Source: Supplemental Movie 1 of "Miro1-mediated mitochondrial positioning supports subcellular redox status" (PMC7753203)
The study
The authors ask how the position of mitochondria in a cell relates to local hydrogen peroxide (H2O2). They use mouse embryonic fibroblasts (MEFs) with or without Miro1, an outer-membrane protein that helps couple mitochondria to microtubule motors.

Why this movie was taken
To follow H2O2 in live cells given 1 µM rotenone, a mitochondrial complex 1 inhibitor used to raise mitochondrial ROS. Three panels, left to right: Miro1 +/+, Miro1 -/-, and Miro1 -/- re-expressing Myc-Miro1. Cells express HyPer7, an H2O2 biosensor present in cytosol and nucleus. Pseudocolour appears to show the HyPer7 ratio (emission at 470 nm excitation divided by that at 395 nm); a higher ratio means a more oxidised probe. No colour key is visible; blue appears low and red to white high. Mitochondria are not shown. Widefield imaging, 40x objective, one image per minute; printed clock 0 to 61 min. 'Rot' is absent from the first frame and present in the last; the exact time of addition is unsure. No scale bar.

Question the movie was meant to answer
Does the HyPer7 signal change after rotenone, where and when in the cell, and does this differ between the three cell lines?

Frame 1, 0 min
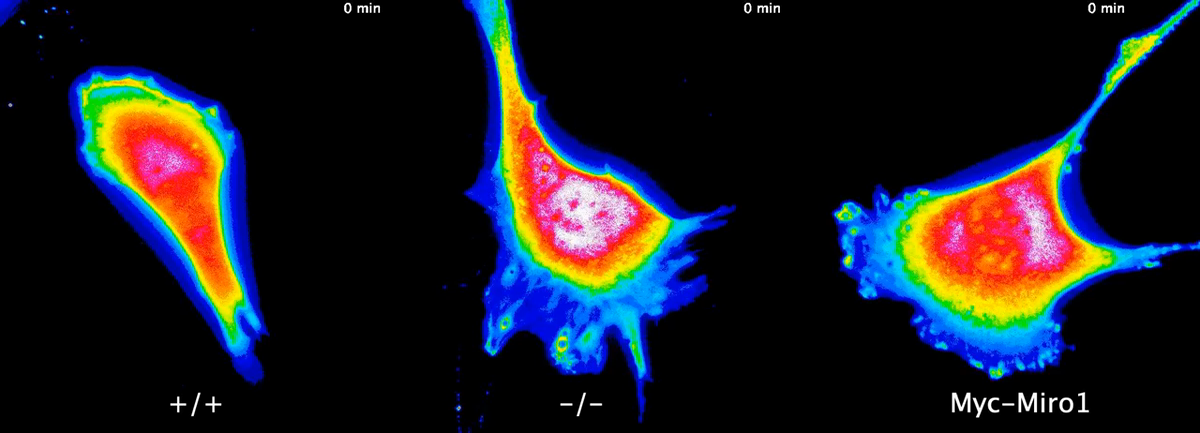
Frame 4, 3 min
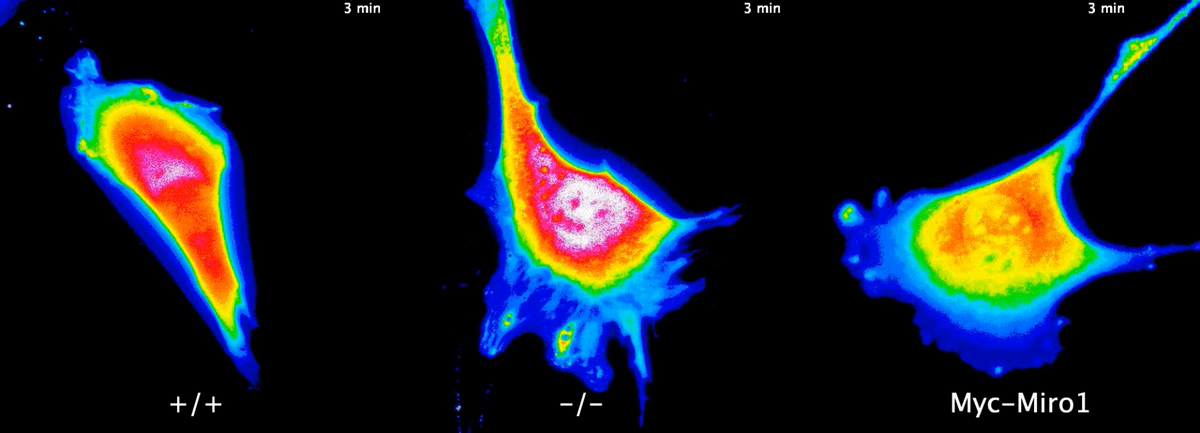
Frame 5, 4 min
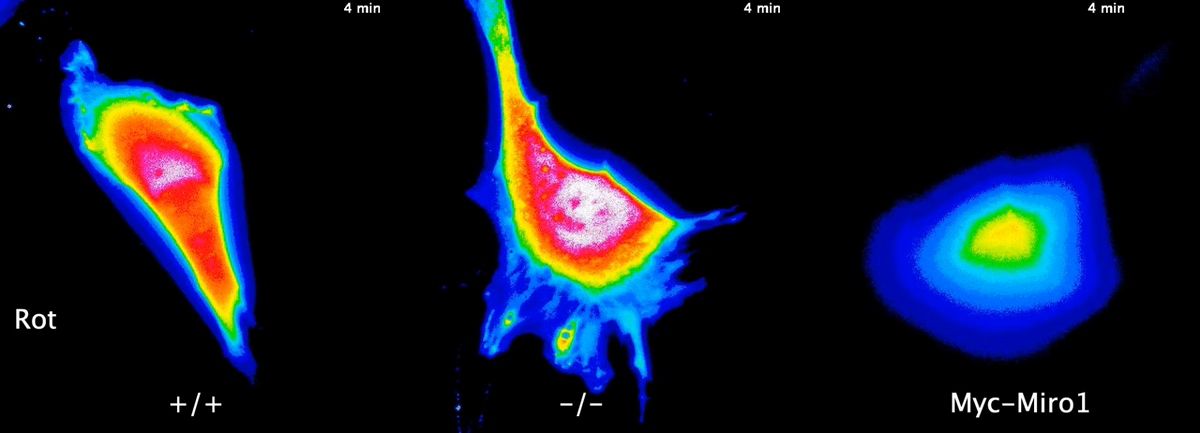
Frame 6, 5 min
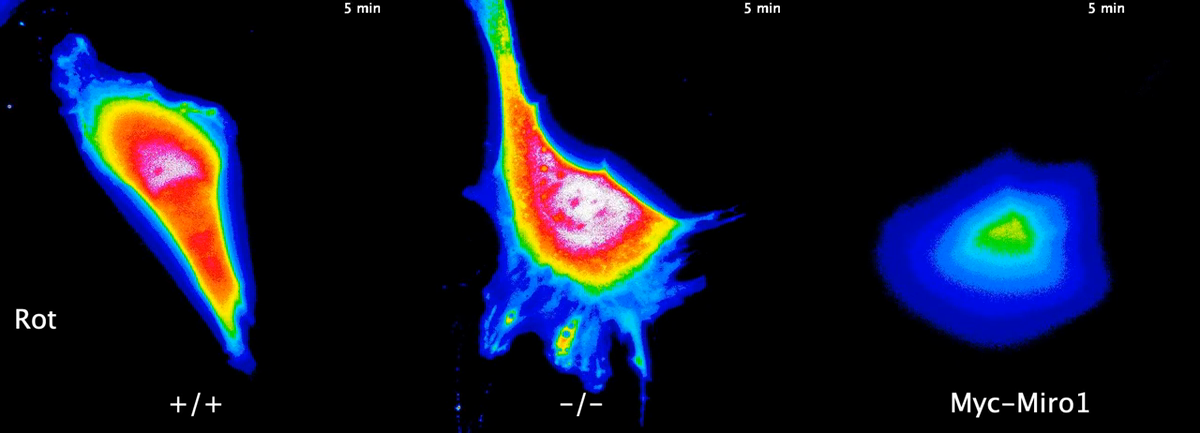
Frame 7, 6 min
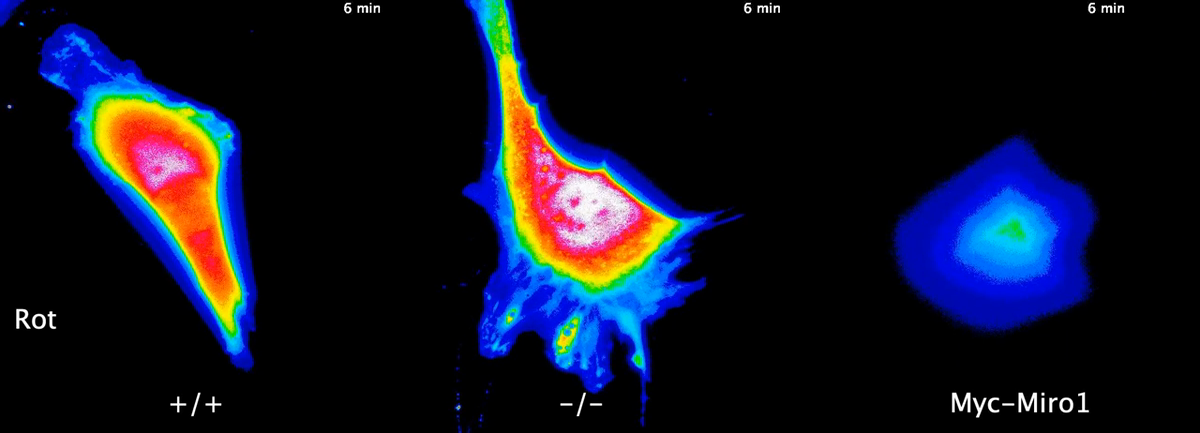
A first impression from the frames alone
The nucleus looks like the strongest compartment in the Miro1 -/- cell but weaker than perinuclear cytoplasm in the other two, from before rotenone. Seen: in the Myc-Miro1 cell an oval region with nucleolus-like spots is weaker than the patches on either side. A rounded region between the two +/+ patches is also weaker, most clearly late on. In the Miro1 -/- cell the strongest zone itself contains nucleolus-like spots, and this is already so at 0 min. The notes treat each nucleus separately and do not compare this arrangement. Established: H2O2 can enter nuclei, and perinuclear mitochondria are reported when Miro1 is lost. Inference: mitochondrial crowding could favour nuclear oxidation, but different probe partition or cell thickness would give the same contrast. Nuclear identity is inferred, and there is one cell per line.

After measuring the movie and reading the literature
Bright nucleus without Miro1: one cell, cause untested
In this movie the nucleus is the brightest area in the one cell without Miro1 but dimmer than the cytoplasm at its poles in the two cells with Miro1; among the paper's other images this pattern has exceptions in both directions, and nothing here shows whether it reflects more peroxide, cell shape or sensor distribution.

Three fibroblasts carry a peroxide sensor, one per line. No nuclear marker, single-channel brightness or cell height is available, so the cause of what follows is untested.

The observation holds in 3 of 3 cells. Without Miro1 the zone with nucleolus-like spots is strongest from 0 min; with Miro1 an oval nucleus is weaker than cytoplasm at its poles. On an ordinal scale, nucleus against brightest neighbouring sector at 0 min is 0.90 vs 0.82 (-/-), 0.67 vs 0.82 (+/+) and 0.69 vs 0.87 (Myc-Miro1), and the order persists to 61 min. The -/- margin is thin: shifting the outline gives -0.02 to 0.12 at 0 min. The +/+ nucleus still exceeds the thin flanks.

Is this tied to Miro1? By eye, across untreated cells, the nucleus lies in the brightest zone in 4 of 6 -/- cells (both movies, Figs 6A, 7A) and 2 of 7 +/+ cells (both in Fig. 7A). The -/- exceptions are Fig. 4A and Supp. Fig. 4, the latter complicated by mitochondrial overlay. Four of 7 +/+ nuclei are dim (this movie, Figs 5A, 6A, Supp. Fig. 1B) and one is level (movie 2). That is a lean, not a rule.

Could it be optical? When the Myc-Miro1 cell went out of focus once, its displayed value fell from 0.69 to 0.25 and its nucleus became strongest in all three blurred frames. So the map is not purely a ratio. But this does not account for the -/- cell: its outline is as sharp as the others, artificial blur reverses the Myc contrast only when extreme, and never reverses the +/+ one. Cell height and probe distribution remain possible and untested. The map does respond to peroxide made by glucose oxidase.

The paper already covers most of this. It prints these cells (Fig. 2A), reports nuclear oxidation rising after rotenone without Miro1, and states a raised baseline on H2AX evidence. Its nuclear plot starts every line at 1, so it cannot show baseline. I found no nucleus-to-perinuclear comparison; that alone would be new. In endothelial cells, basal nuclear and cytosolic HyPer7 did not differ significantly.

My reading: a real picture feature, most likely cell-to-cell variation in shape and light collection (about 50%), with true nuclear oxidation about 25% and probe partition about 15%. Confocal single-channel images with a nuclear marker in many cells per line would decide.

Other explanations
1. Truly higher nuclear oxidation in -/- (about 25%). For: nuclear HyPer7 rises about 10% by 60 min in -/-, about 5% in Myc, and does not rise in +/+; H2AX phosphorylation reported higher at baseline; tally 4 of 6 vs 2 of 7. Against: 2 of 6 -/- and 2 of 7 +/+ cells break the rule; the HyPer7 plot is set to 1 at time 0 and cannot show baseline.
2. Different probe partition between nucleus and cytosol showing through an impure ratio (about 15%). Untested: no single channels. Nuclear probe brightness is very heterogeneous in another study.
3. The bright -/- zone is not the nucleus (about 5%). Against: nucleolus-like spots; another -/- cell has the bright zone over a paxillin-free nucleus.
4. Clipping creates the contrast: rejected at baseline, 0.6% of nuclear pixels clipped.
5. Focus difference of the -/- cell: tested, came out against.

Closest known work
PMC7753203 (source; passages read): nearest result. Same cells, claims raised nuclear oxidation without Miro1 at rest and after rotenone. Left as new: only the direct nucleus-to-perinuclear comparison at rest, which has exceptions in both genotypes.
PMC8466187 (opened): targeted HyPer7 in endothelial cells; basal nuclear and cytosolic ratios not significantly different; nuclear probe brightness heterogeneous. No Miro1 manipulation.
PMC8418531 (opened): thickness plus background and noise make false ratio gradients; shown at cell edges, so only an analogy for the nucleus.
PMC5793800 (abstract only): Miro loss changes mitochondrial distribution in fibroblasts; no nuclear H2O2 in the abstract.
A hypoxia paper on perinuclear clustering and nuclear oxidants is recalled only; a title search did not return it.

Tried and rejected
Defocus of the -/- cell as the cause: came out against. Whole-ring median in +/+: mixes flanks with poles and gives a difference near zero, so sectors were used. Clipping as cause: rejected at baseline. Pixel comparison of ratio and raw channels in Supp. Fig. 3: not possible, figure files absent from the sandbox. mmc2 nuclei: mitochondrial overlay prevents a clean ring. 'Artefact' as the verdict of my first draft: withdrawn, since the optical cause is not demonstrated for the -/- cell.

